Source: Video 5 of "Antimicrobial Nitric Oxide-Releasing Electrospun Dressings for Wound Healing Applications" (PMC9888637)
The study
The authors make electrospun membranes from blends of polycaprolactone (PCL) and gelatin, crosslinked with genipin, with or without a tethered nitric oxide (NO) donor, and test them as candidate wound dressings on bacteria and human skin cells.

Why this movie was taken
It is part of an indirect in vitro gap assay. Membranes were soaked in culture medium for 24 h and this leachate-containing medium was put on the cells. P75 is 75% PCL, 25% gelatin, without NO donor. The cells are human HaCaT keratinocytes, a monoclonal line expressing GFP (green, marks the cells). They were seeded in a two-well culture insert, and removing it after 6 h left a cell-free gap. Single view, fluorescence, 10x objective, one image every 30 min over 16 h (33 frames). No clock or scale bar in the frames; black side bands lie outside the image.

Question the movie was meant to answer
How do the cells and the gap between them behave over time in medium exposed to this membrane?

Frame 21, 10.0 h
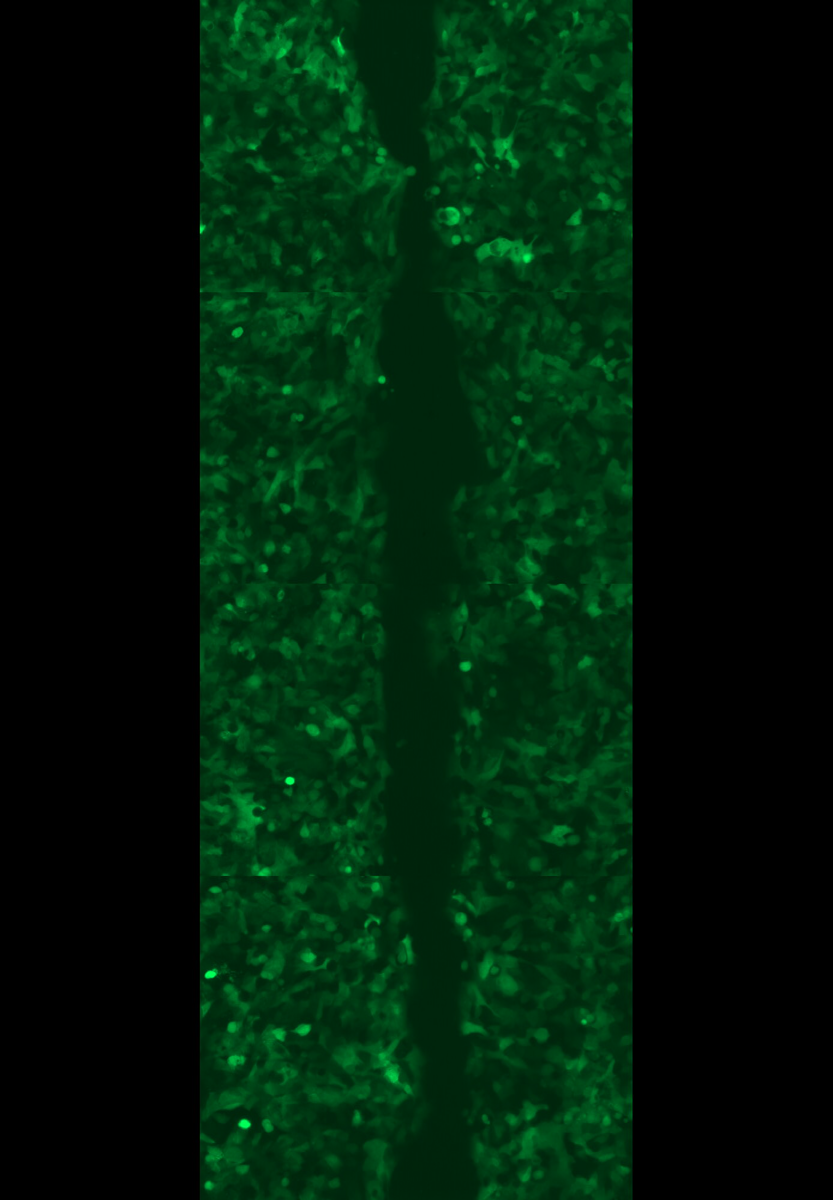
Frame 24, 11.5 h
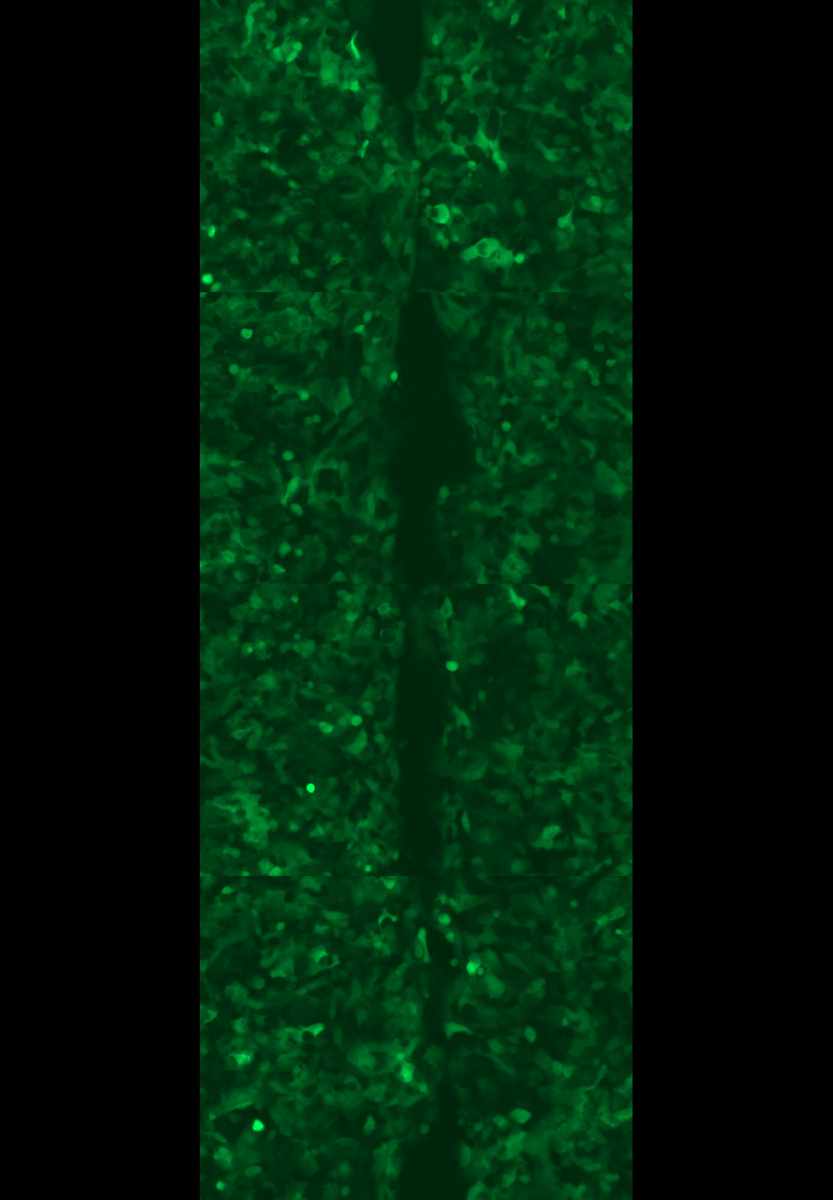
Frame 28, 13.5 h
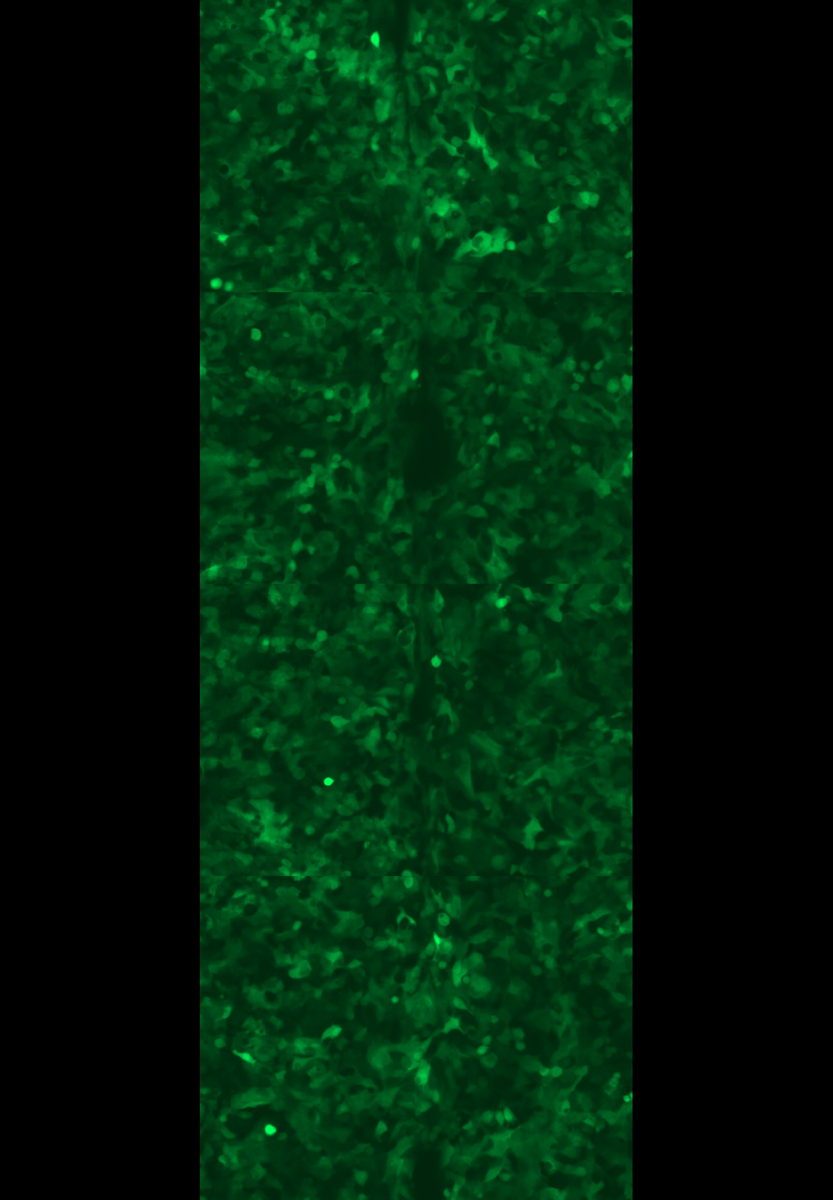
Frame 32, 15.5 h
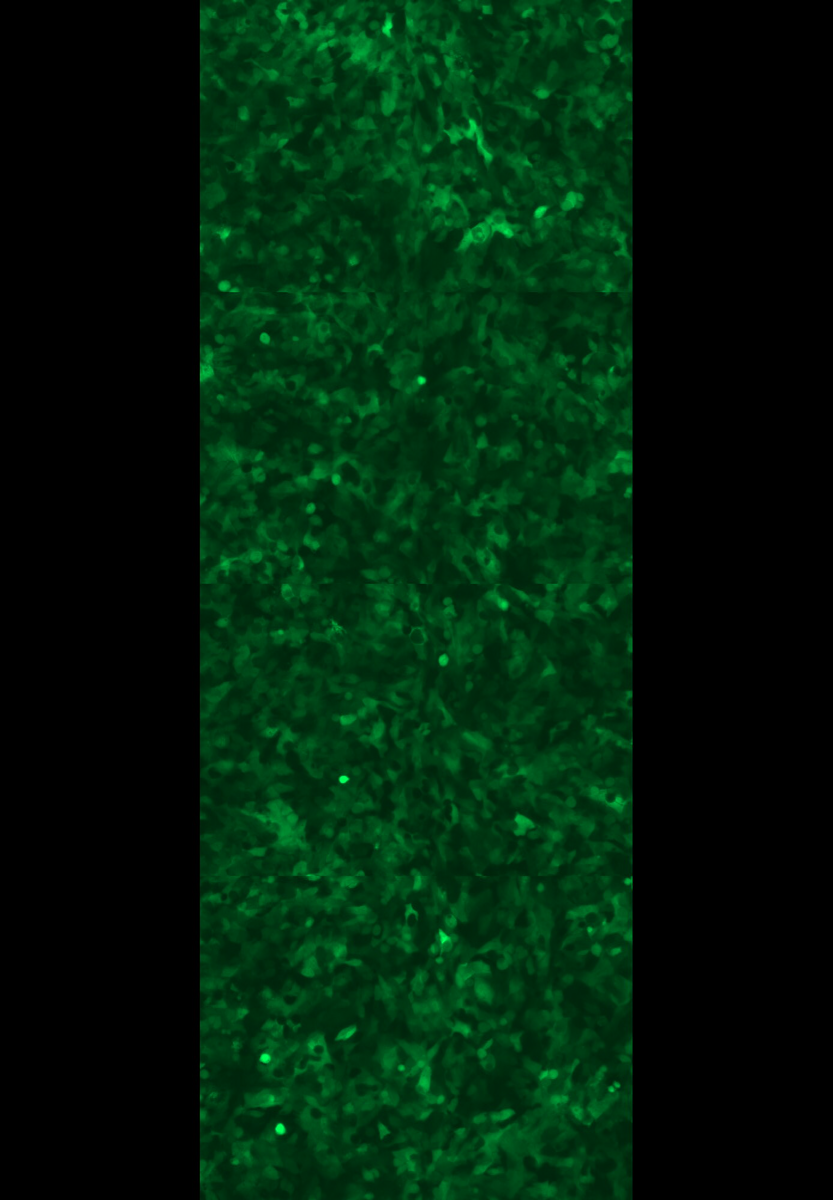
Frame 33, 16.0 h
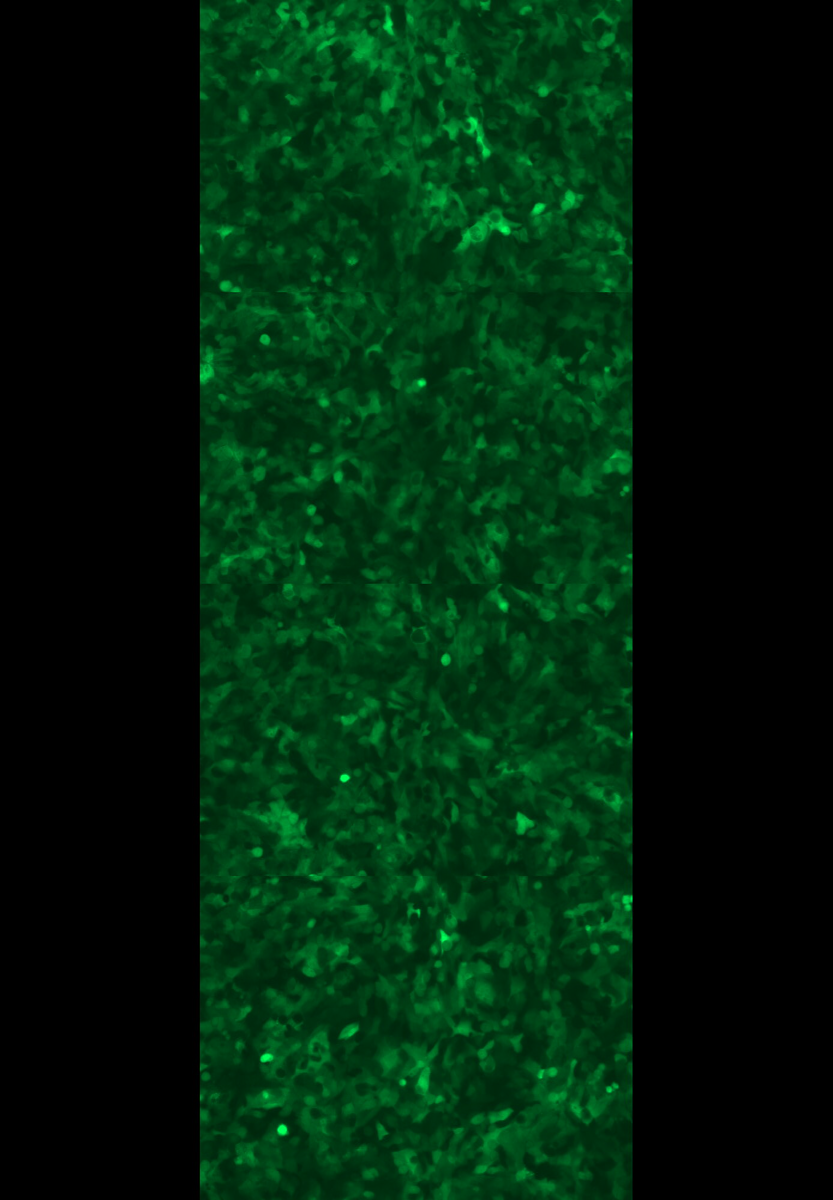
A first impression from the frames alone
A small round body travels along the healed sheet, parallel to the seam, for 3.5 h. Seen: from about 12.5 h one small, compact, GFP-positive body takes a new position in every frame. It runs almost parallel to the seam, away from the level of the projection, and is still moving at 16 h. The steps are large at first, then shorter and uneven. By my estimate it covers roughly four fifths of the starting gap width, several times faster than either front ever moved, while the cells beneath are nearly still. Inference: it is not coupled to the sheet. It could be a shed cell or fragment rolling on top in slow medium flow, or a live cell crawling over or between its neighbours. The notes do not mention it. The link between frames rests on similar size, similar brightness and a smooth path.

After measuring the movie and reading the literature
Loose round body drifts across healed cell sheet
One small round glowing body that had ridden on a skin-cell sheet for about ten hours came loose as the gap closed and travelled about 0.37 mm along it; it is more likely a shed or dead cell moved passively than a crawling cell, but nothing in the movie proves which.

What is missing comes first. Whether this body is alive, and whether it lies above the sheet, needs depth, short intervals and a viability dye, none of which this movie has. A test for a shared direction among loose bodies in the same well did not hold up by eye.

What is seen is firm, for one body in one movie. A small round GFP-bright body moves along the freshly closed sheet in 8 of 8 frames, 26 to 33. Size and brightness hardly change, and no other compact spot nearby can be swapped for it. It covers 174 px net, 0.85 of the starting gap or about 370 µm, in steps of 60, 31, 27, 10, 9, 24 and 14 px. The sheet beside it moves 1 px or less per frame in that direction.

The history is longer than the first reader saw. A body of the same size and brightness sits just above a stitching seam from frame 5 to 24, carried rightward with the cells, reaches the seam at frame 25 and is below it at frame 26. I infer that it is the same body, held by the sheet for about ten hours and released around closure.

I favour a shed or dead cell moved passively, at about 75%. It stays round, steps unevenly, and moves faster than keratinocytes usually crawl (general knowledge). In si_008, 2 of 2 bodies on bare plastic make hops as large, in the same direction as each other, with no cells beneath; in si_004 one body on the sheet makes two shorter hops and then slows. The driver, whether medium drift, tilt or the stage, is untested.

Several results speak against this or weaken it. Automatic linking gave 14 steps one way and 1 the other in this well, but by eye only one other body, at the very start, hops convincingly; the rest are dim, mispaired or sheet motion. Other bright round bodies stay with the sheet during the same hours. No other movie of five shows a long run over a healed sheet. A live crawling cell therefore keeps about 18%.

The paper plots closure only; its text, Figure 11 and supplement do not mention the body. The nearest paper I opened, CellTraxx, treats floating cells as a nuisance in gap assays, and extruded dead cells are known to lie on epithelia. Only this one path is new. No link to the membrane leachate was tested or is claimed. It is a caution for automated tracking and little more.

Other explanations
1. Live cell crawling over or between neighbours, ~18%. For: persistent path over seven steps, GFP retained, and neighbouring round bodies do not move with it. Against: round shape throughout, mean 1.8 and peak 4.3 µm/min, which is fast for a keratinocyte from general knowledge (no HaCaT speed found in the paper opened).
2. Pushed by protrusions or cilia-like activity of the cells beneath, ~5%. For: it had ridden on the sheet. Against: sheet motion of 1 px or less along the path; similar steps on bare plastic.
3. Different bodies appearing in turn, <2%. Against: one unmatched spot per frame, constant size and brightness, ~0.6 chance links per movie.
4. Stitching or registration artefact, <1% for frames 26-33, which lie inside one tile over a nearly still sheet. It does make the step from frame 25 to 26 uncertain.

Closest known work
Nearest opened: PMC10752880 (CellTraxx; passages). It says floating cells can remain after scratching and washing, attach in the wound and mislead gap measurements. Same: loose cells in gap assays as a nuisance. Different: reattachment, not travel over a closed sheet. What is left as new is only this one path.
PMC5158079 (opened, passages): extruded apoptotic cells and bodies lie on the apical face of MDCK sheets. Different: no travel in the passages read.
PMC6032280 (opened): no speed terms matched, so no comparison.
PMC7349681 (not opened, listed): review of how cells leave a sheet.
Cell rolling under imposed shear (titles and openings only, none opened).

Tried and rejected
- Successive different bodies: rejected. Sheet flow: rejected by template matching.
- First appearance at 12.5 h: corrected by back-tracking to frame 5.
- Common direction of loose bodies in this well: my own first version leaned on automatic link counts (main 14/1, si_002 13/1, si_004 7/0, si_005 6/4, si_008 4/17) and sign tests. Inspection showed most main links and many si_008 links to be doubtful or sheet motion, and several belong to one body, so I withdraw the counts and p values as evidence.
- si_007: 22 links against a null of 8.6, most along x, no claim made.
- A strict mobile-spot filter found the track at frames 26, 27, 28 and 32 but missed short steps. A first gap-width attempt failed on its threshold, redone in a check.

